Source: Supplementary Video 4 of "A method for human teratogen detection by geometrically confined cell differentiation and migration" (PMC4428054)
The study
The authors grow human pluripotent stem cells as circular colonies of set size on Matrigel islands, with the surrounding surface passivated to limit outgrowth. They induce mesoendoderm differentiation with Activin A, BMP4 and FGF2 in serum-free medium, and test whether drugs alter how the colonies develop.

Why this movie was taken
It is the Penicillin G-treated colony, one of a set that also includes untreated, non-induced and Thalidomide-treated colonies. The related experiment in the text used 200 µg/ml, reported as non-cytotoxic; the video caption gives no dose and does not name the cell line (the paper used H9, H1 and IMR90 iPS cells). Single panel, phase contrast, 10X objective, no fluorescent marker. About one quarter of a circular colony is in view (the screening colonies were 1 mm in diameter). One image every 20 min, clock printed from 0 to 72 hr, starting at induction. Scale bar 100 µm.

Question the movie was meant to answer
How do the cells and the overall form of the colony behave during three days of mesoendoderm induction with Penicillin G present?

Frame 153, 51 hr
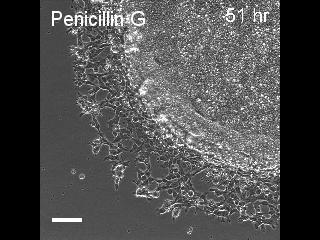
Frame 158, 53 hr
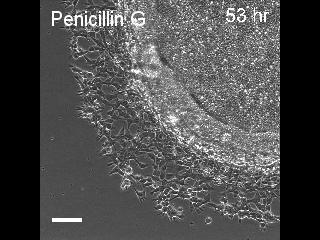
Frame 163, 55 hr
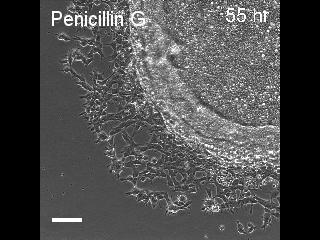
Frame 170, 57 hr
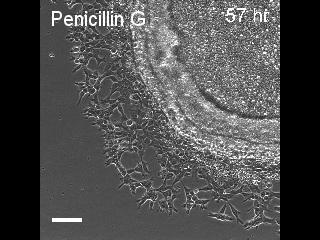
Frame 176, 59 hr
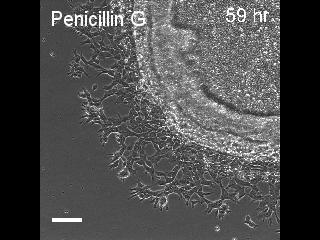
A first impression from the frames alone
Ring front keeps advancing toward the centre after the core's outer edge stops, then reverses. Seen: the groove appears as a short dark line at about 51 hr, becomes a nearly unbroken arc by 55 hr and moves toward the centre until 72 hr, by roughly 150 µm in the notes' estimate. The core's outer edge hardly moves between about 57 and 62 hr and then spreads outward, so the ring widens in both directions. The speckled centre keeps its texture and shows no matching inward flow up to the groove. Inference: a simple purse-string contraction would carry the outer edge inward too, so the front is more likely a second cell layer travelling under or over a stationary epithelium, as in gastrulation-like ingression. A rolling fold fed by growth is the alternative. Established: mesoendoderm cells migrate inward to form an annulus in this type of assay. The steady front and its decoupling from the edge are not explained by the background.

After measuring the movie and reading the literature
Inner ring keeps advancing after outer edge reverses
In one disc of human stem cells turning into early mesoderm and endoderm, a circular groove keeps moving inward at about 7 µm per hour after the disc's outer edge stops and moves back outward; the paper already plots the edge reversal and describes cells travelling inward over another cell layer.

When human pluripotent colonies are driven toward mesoendoderm, a ring appears near their rim on day 3. The first reader noticed that the dark groove bordering the ring keeps moving inward after the core's outer edge has stopped.

What cannot be tested comes first. Layering needs depth or labelled cells, and central cells in this movie cannot be followed for even an hour. Over, under or folding are therefore inferences.

What is seen is solid for this one colony. From 60 hr the groove moves inward in 5 of 5 sectors at 6.1-8.2 µm/h, nearly in a straight line, while the core edge moves outward in 4 of 5. The edge had retreated 56-71 µm and turned at 58-61 hr; the groove's speed did not change across that turn. Two cautions apply. The loose fringe shrinks inward about 77 µm over the same hours, so the spreading edge may partly be fringe cells packing on. And the centre is slow, not still: about 1-2.5 µm/h, or 2-4 after background subtraction, rising to 3-6 beside the groove.

The other movies support part of this. A groove moves inward in both other induced colonies and is absent in the single uninduced one. The opposite motion is less general. In the untreated colony the edge turns outward, but early grooves break or fade and a continuous arc exists only from about 65 hr, with inconsistent tracked speeds. In thalidomide the edge reaches a plateau without reversing in 4 of 4 rows.

I favour a multicellular ridge advancing over a slower epithelium (about 60%). A rolling fold is the serious rival (25%): the groove is born 100-130 µm inside the edge and inflow is graded ahead of it. Whole-colony contraction cannot be the only driver after 58 hr here, but a contractile inner ring remains possible.

Most of this is in the paper. It states that peripheral cells migrate about 200 µm inward on top of a substrate-attached layer and shows a confocal ridge with a furrow. Its Penicillin G kymograph draws the edge turning outward on day 3. Figures 4 and 5 and Supplementary S3, S5 and S12 show end points or daily rings. The nearest other paper opened, on mouse micropatterns, reports a perimeter ridge at 48 h lying further inward at 72 h.

What is left is a groove speed and its independence from the edge in one colony: a modest refinement.

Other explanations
1. Rolling fold or buckle of one sheet fed by inflow and growth, about 25%. For: starts inside the epithelium, graded inflow ahead, two roughly parallel lines, furrow in confocal. Against: centre well below groove speed, so the fold must keep recruiting cells. Not excluded.
2. Cells moving UNDER the epithelium, about 8%. For: suggested in mouse micropatterns. Against: source reports T+ cells on top. The movie cannot tell over from under.
3. Differentiation or thickening wave without transport, about 4%. Against: texture behind the groove moves inward, though those matches partly follow the groove itself.
4. Whole-colony purse string as the only driver after 58 hr, about 2%: edge outward in 4 of 5 sectors while groove moves in. A contractile ring at the inner opening is NOT excluded; the thalidomide ring closes to a pit with its edge on a plateau.
5. Focus or optical artefact, about 1%: groove in 3 of 3 induced movies, 0 of 1 uninduced.

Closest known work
PMC4428054 (opened; source, nearest): same movie; inward migration over a layer, ridge and edge turn all present. Left as new: groove speed (6-8 µm/h, one colony) and the explicit opposite motion of groove and edge.
PMC5807051 (opened, passages; nearest other paper): mouse epiblast-like micropatterns form a 2-3-layer ridge at the perimeter at 48 h, more central at 72 h, 'volcano-like', N-cadherin+ cells beneath the epithelium. Same: inward ridge, layering. Differs: mouse, fixed images in the passages read, under rather than on top, no edge reversal there.
PMC5561212 (opened, passages): same group's 2017 assay, inward migration to annulus; no groove kinetics in passages read.
PMC7728446 (opened, passages): human gastruloids; no moving ridge in passages read.
PMC10064534 (opened, passages): multilayer at colony edge that spreads after barrier removal; no inward front in passages read.
PMC10171865 (abstract opening only): mouse streak ingression.

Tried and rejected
Template tracking of central speckles over 1-2 h: essentially none accepted, so not evidence of stasis; its synthetic control had too few windows to validate it. Replaced by short-lag ensemble correlation with imposed-shift control. Untreated groove tracking: three attempts, speeds 0.3-9 µm/h depending on sector and method; no steady speed claimed. Untreated edge tracker pinned at its limit in 2 of 4 sectors; those values discarded and the edge read from the kymographs. Whole-colony purse string as sole driver and focus artefact rejected.

